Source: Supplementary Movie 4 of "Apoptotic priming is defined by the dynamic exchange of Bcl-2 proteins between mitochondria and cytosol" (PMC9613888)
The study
The authors use photobleaching and photoactivation in live cells to follow how Bcl-2 family proteins, which regulate apoptosis at the outer mitochondrial membrane, move between mitochondria and cytosol, and test whether pro-apoptotic BH3-only partner proteins affect this.

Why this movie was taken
It is one of a set, each with a different BH3-only protein; here it is tBid. The cells are mouse embryonic fibroblasts lacking Bax and Bak, transiently expressing Bcl-XL tagged with photoactivatable GFP (green, bright only after activation), H2B-mRFP (red, nucleus, marks transfected cells) and mCherry-tBid (also red, identified by its mitochondrial localisation). A region of the cytosol is activated with a 10 ms pulse of a 405 nm laser, and green fluorescence is then followed. Single merged view, spinning-disc confocal, 63x objective. The methods give one image every 5 s; no clock or scale bar is visible in the frames supplied, and the activated region is not outlined in them.

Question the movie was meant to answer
After photoactivation in one region, what happens over time to the green Bcl-XL signal there and in the rest of the cell when tBid is present?

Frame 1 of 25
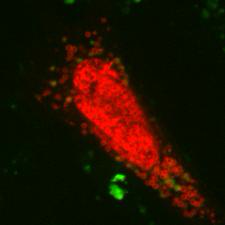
Bcl-XL protects cells by holding pro-apoptotic relatives in check at the outer mitochondrial membrane. In other work it divides its time between cytosol and mitochondria, inserting by a C-terminal tail anchor and returning to the cytosol. tBid, the cleaved and active form of Bid, sits in the same membrane and can dock its BH3 domain into Bcl-XL's groove, which might hold Bcl-XL there. Photoactivation will mark one local pool of Bcl-XL: soluble molecules should spread through the cell within seconds, whereas membrane-held molecules should stay on the mitochondria where they were lit.

The cell appears not yet activated, as no part of its cytoplasm has a strong PA-GFP signal. The faint specks among the mitochondria could be autofluorescence or slight prior activation, and the brightest patch lies beside the cell, so it is probably not part of its Bcl-XL pool. H2B-mRFP fills a large, uncondensed nucleus, so the cell shows no nuclear sign of apoptosis, as expected without Bax and Bak. mCherry-tBid marks short, rounded mitochondria, several with dim centres that fit a membrane location, packed at one nuclear pole and scattered around the other. If these mitochondria are truly separate, Bcl-XL cannot pass between them by diffusing within a membrane; it must travel through the cytosol, unless they fuse.

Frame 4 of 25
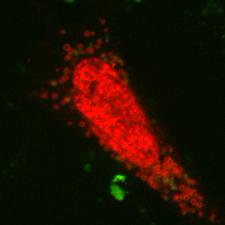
The cell has still not been activated: no region of cytosol or group of mitochondria gains PA-GFP signal over these roughly 15 s, so this stretch serves as the baseline. The faint specks among the mitochondria dim slightly instead. The bright material beside the cell and the patches farther away also fade somewhat, so bleaching probably explains this better than Bcl-XL leaving membranes. Several specks sit in gaps between mitochondria, which favours autofluorescent bodies such as lysosomes.

mCherry-tBid now outlines many mitochondria as small closed rings, especially at the sparser nuclear pole, supporting a location on the mitochondrial surface and a network broken into separate spheres. The mitochondria shift only slightly, by jostling or short-range transport, and I see no clear fusion or division. Carriage by moving mitochondria would therefore spread activated Bcl-XL very little on this timescale, so rapid long-range spread would point to movement through the cytosol.

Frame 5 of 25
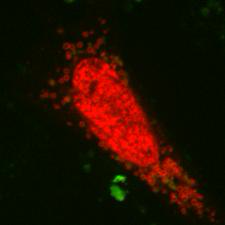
Bcl-XL shows no clear redistribution over this roughly 5 s step. PA-GFP signal does not jump in any patch of cytosol or group of mitochondria, so I still cannot identify an activated pool. Some tBid-marked mitochondria in the packed cluster look slightly richer in PA-GFP than before, but the difference is about as small as the frame-to-frame flicker. It could be the first trace of activated Bcl-XL on membranes, or just shifting focus and overlap between crowded organelles. A real rise should persist and grow in the next frames.

The mitochondria remain separate small spheres and rings. Those at the sparse pole shift by about a mitochondrial width or less, consistent with jostling or short transport on the cytoskeleton, and the packed ones rearrange slightly. mCherry-tBid stays on them with no obvious diffuse pool, so the tBid-bearing membranes that might hold Bcl-XL remain in place.

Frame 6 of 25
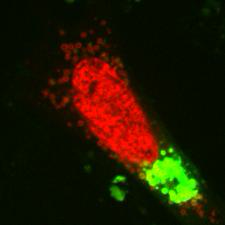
Photoactivation has now lit a local pool of Bcl-XL, and most of it sits on mitochondria. PA-GFP signal jumps within one interval across much of the packed cluster at one nuclear pole. At its edges the signal resolves into single round bodies the size of the tBid-marked mitochondria, while a gap inside the cluster is far dimmer; the light left in it probably comes from mitochondria above and below focus. A mainly soluble pool would instead have filled such gaps and thinned out through the cell within seconds.

A faint haze surrounds the cluster and runs along the adjacent flank of the nucleus, probably a small cytosolic fraction already spreading, though out-of-focus glare could contribute. Mitochondria just outside the lit group carry intermediate signal, from weak activation at the edge of the pulse or early transfer. Those at the opposite pole show no clear gain. Close to half of the lit area is saturated, which hides differences within the cluster, so early loss there could go unseen. The slight enrichment in frame 5 was probably flicker, not activation.

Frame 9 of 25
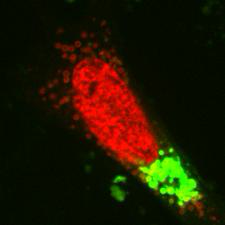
Most Bcl-XL is staying on the mitochondria where it was lit. Over these roughly 15 s the activated cluster loses only about 5% of its PA-GFP signal, within what bleaching could explain, and the two bright mitochondria standing apart beside the nucleus hold most of theirs. At the cluster's outer end, a bright mitochondrion lies next to dim ones without their signals evening out. The cluster loosens slightly as single mitochondria shift at its edges, and they carry their Bcl-XL with them, so this is organelle movement rather than protein exchange.

A small soluble fraction probably does spread. The haze closest to the cluster fades by about a fifth or more, faster than the cluster itself, while a trace of signal, a few per cent of the lit level at most, comes up around the opposite pole. The haze farther along the nuclear flank hardly changes and may be mostly out-of-focus light.

The interval is already informative. In other work the mobile half of GFP-Bcl-XL on mitochondria recovers after bleaching with a half-time near 20 s (PMC3594749). In the companion movie of Bcl-XL without a BH3-only partner, the lit region loses about 16% in the same 15 s and mitochondria around it visibly gain signal. Neither is evident here, which fits tBid holding Bcl-XL, although saturation flatters the retention.

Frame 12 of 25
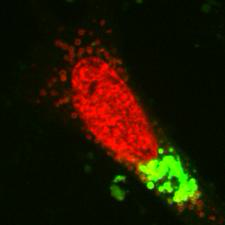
Most Bcl-XL remains on its original mitochondria about 30 s after activation, with no sign that neighbouring ones are gaining it. One lit mitochondrion pulls away from the flank of the packed cluster and stands alone by the end, still strongly PA-GFP-positive. A separated organelle like this is a useful test, because Bcl-XL leaving its membrane would dim it or light the surrounding cytosol, and neither is evident, although saturation could mask a modest loss.

The smaller of the two lit mitochondria beside the nucleus does dim, by about a fifth, and drops out of saturation. Its tBid signal is also lower at that point, so it may be slipping out of focus, but some loss of Bcl-XL or bleaching is possible. Its larger neighbour barely changes.

The dimmer tBid-marked mitochondria at the cluster's outer end do not catch up with their bright neighbours, and those at the opposite nuclear pole carry no more than the trace seen earlier. Inside the cluster, a small lit mitochondrion shifts out of the gap to its rim and others regroup below. The gap reshapes without filling, so the mitochondria are moving while their Bcl-XL stays aboard. Some now touch, but fusion cannot be told from crowding. This fits stable membrane binding, probably helped by tBid, but slow release remains possible.

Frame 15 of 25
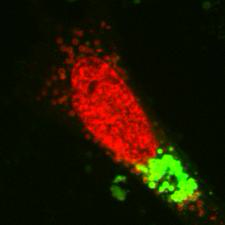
Bcl-XL still stays with most of the mitochondria that were lit, now about 45 s after activation, even as those organelles rearrange. The mitochondria at the nuclear edge of the cluster separate as a small group within one interval and keep strong PA-GFP signal, while the three below the gap resolve into distinct spheres. The lone mitochondrion drifts back against the cluster, so its separation was brief and probably reflects jostling or short cytoskeletal transport. It is still saturated across its width, so whether its Bcl-XL lies at the rim cannot be read. A weakly lit mitochondrion at the outer end, which is not saturated, does show PA-GFP as a ring matching its tBid ring, as expected for Bcl-XL on the outer membrane.

The smaller of the two lit mitochondria beside the nucleus stays dimmer than before, while its tBid signal returns to near its earlier level. Focus alone therefore explains this poorly; bleaching or slow release is possible. Release is not supported by any matching gain: tBid-marked mitochondria at the opposite pole stay without clear further PA-GFP gain, and the gap does not fill. Retention fits tBid-bound Bcl-XL, but this cell alone cannot show that tBid causes it.

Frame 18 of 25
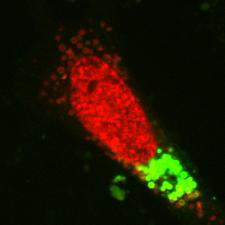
Bcl-XL remains on its original mitochondria about 60 s after activation, even as the packed cluster loosens. At its outer flank, single PA-GFP-positive spheres pull apart with darker cytosol between them. The lone mitochondrion joins the cluster and then separates again, still strongly PA-GFP-positive, so contact has not visibly drained its Bcl-XL, although saturation would hide a modest loss.

The best place to look for transfer is the outer end, where mitochondria next to the lit group show as rings carrying both tBid and modest, unsaturated PA-GFP signal. Dimly lit mitochondria lay here from the first post-pulse image, and together they do not gain signal over this interval, so weak activation at the edge of the pulse explains them better than import. Their ring shape places Bcl-XL at the mitochondrial surface. Just beyond, two tBid-marked mitochondria line up as a short rod, by fusion or close contact, without gaining clear PA-GFP signal. The mitochondria at the opposite pole also gain nothing further that can be seen. Any exchange through the cytosol is therefore too slow or too small to detect here, which still fits tBid-bound Bcl-XL without proving it.

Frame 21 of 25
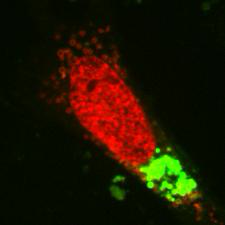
Bcl-XL is still held on the mitochondria that were lit, about 75 s after activation, while those organelles keep rearranging. At the cluster's lower outer edge, a compact lit group loosens into a short string of small spheres, and the cleft running from the central gap into the packed mass narrows and lengthens. The separated spheres stay strongly PA-GFP-positive and the spaces between them stay much dimmer, so the protein travels with its membrane rather than leaking into the cytosol, although saturation could still hide a modest loss.

The tBid ring next to the lit group, the best candidate for transfer, has not clearly brightened. That favours weak activation by the original pulse over continuing import. The short rod beyond it bends and looks less continuous, which weakens the case for fusion. At the opposite pole, mitochondria still resolve as hollow tBid rings, without clear PA-GFP gain. They carry tBid too, so tBid on a membrane does not visibly draw in Bcl-XL from the lit pool on this timescale, probably because little is released.

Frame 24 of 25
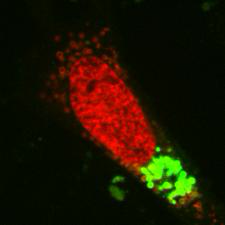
Bcl-XL is still confined mainly to the mitochondria where it was lit, about 90 s after activation. By the end a thin dark cleft separates a row of strongly PA-GFP-positive mitochondria at the nuclear edge of the packed mass, so they were pressed together rather than fully fused. The string at the lower outer edge meanwhile packs back against the cluster, and two spheres below the gap draw into contact; neither group visibly loses its Bcl-XL.

The smaller lit mitochondrion beside the nucleus brightens and then dims again. A rise between two images points to focus or movement, yet it now holds about half its first post-pulse PA-GFP signal while its tBid signal has fallen much less. Bleaching or slow release may therefore add to the flicker, and its larger neighbour is too saturated to rule this out elsewhere. Beside the cluster's nuclear edge, a tBid ring with weak PA-GFP signal stays far dimmer than the lit sphere near it, and the opposite pole remains without clear further gain. Any exchange of Bcl-XL between mitochondria is too slow or small to see here, which fits retention by tBid.

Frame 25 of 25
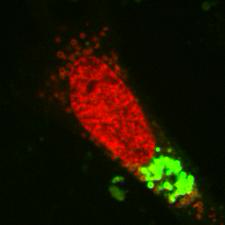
Bcl-XL ends the movie mainly on the mitochondria where it first appeared, about 95 s after activation. The lit cluster keeps about four fifths of its first post-pulse signal, and bleaching could account for the loss. The lone lit mitochondrion stands clear of the cluster and, as its saturation eases, shows a slight PA-GFP dip at its centre, as expected for protein kept on the outer membrane. The string at the lower outer edge draws into a compact group, and the cleft near the nuclear edge partly closes, so these changes are reversible jostling.

The gap does not fill, and tBid-marked mitochondria at the opposite pole still lack clear PA-GFP gain beyond an early trace. Their Bcl-XL is probably present but unactivated, so this shows little exchange rather than absence of Bcl-XL. Because the pulse targeted cytosol, nearby mitochondria might also have captured some soluble Bcl-XL before the first post-pulse image. In companion cells with Bcl-XL alone or with Noxa, the lit region keeps less than half its signal by this time and surrounding mitochondria light up. The contrast supports tBid holding Bcl-XL, although each movie is a single cell and saturation exaggerates retention here.

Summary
Bcl-XL restrains pro-apoptotic relatives at the outer mitochondrial membrane; in other work it shuttles between that membrane and the cytosol, with a mobile half that exchanges with a half-time near 20 s (PMC3594749). Here it shares mitochondria with tBid, whose BH3 domain can dock into its groove. For about the first 20 s (frames 1–5), before activation, tBid marks separate, spherical mitochondria around an uncondensed nucleus. By about 25 s (frame 6) the pulse has revealed a pool of Bcl-XL, almost all of it on mitochondria packed at one nuclear pole. Over the next 95 s, to about 120 s (frame 25), those mitochondria jostle, separate and regroup, carrying their Bcl-XL with them. Weakly lit, unsaturated mitochondria show it as a ring, as expected for the outer membrane. A small soluble fraction probably disperses in the first 15–20 s: haze near the cluster fades and a trace, a few per cent of the lit signal at most, appears elsewhere. After that, tBid-bearing mitochondria at the opposite pole gain no clear PA-GFP signal. The lit region changes shape because organelles move, with little detectable exchange of Bcl-XL between them.

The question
With tBid present, most activated Bcl-XL stays on the mitochondria where it first appears; apart from an early trace, it does not visibly reach the rest of the cell within about 95 s. Frames 6, 12, 21 and 25 show this best: the cluster keeps about 80% of its signal, the opposite pole stays almost unlit, and dim mitochondria beside the cluster do not catch up. Bleaching could explain the loss. The companion movies give the contrast: with Bcl-XL alone or with Noxa, the lit region keeps only about 42–45% by the same time and surrounding mitochondria brighten within 5–15 s. This supports a tBid effect. Its limits are one cell per movie, saturation of close to half the lit area here, which hides loss, and soluble Bcl-XL that could have dispersed or been captured before frame 6. Unsaturated imaging of many cells and a non-binding tBid mutant would show whether BH3 docking is the cause.

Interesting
First, the mitochondria are already separate spheres and rings in frame 1, despite the absence of Bax and Bak. The companion cells with Bcl-XL alone or with Noxa have more elongated mitochondria, and those with Bim also look rounded, so Bcl-XL overexpression alone is a less likely cause. In other work BH3 peptides cause fission without Bax and Bak and increase Bcl-XL binding to Drp1 (PMC2681411), and tBid fragments mitochondria without Bax and Bak (PMC8762556). Here the cause is unproven; comparing expression levels, a BH3-mutant tBid and Drp1 inhibition would test it.

Second, lit mitochondria repeatedly touch and part, and dim neighbours at the cluster's outer end stay dim (frames 6–25). Outer-membrane fusion may be rare here, since it should let Bcl-XL mix. I am moderately confident, because crowding and saturation hide detail; a photoactivatable matrix marker and an inert outer-membrane marker would test it.

Third, the smaller lit mitochondrion beside the nucleus loses about half its PA-GFP signal between frames 6 and 25, mostly after frame 11, while its tBid signal changes much less and its partly saturated neighbour loses little. It might release Bcl-XL faster, or, being unsaturated, reveal bleaching or loss that saturation hides in the others; its flicker shows that focus or movement contributes. Confidence is low. Unsaturated z-stacks with a bleaching control and tBid measured per mitochondrion would test it.

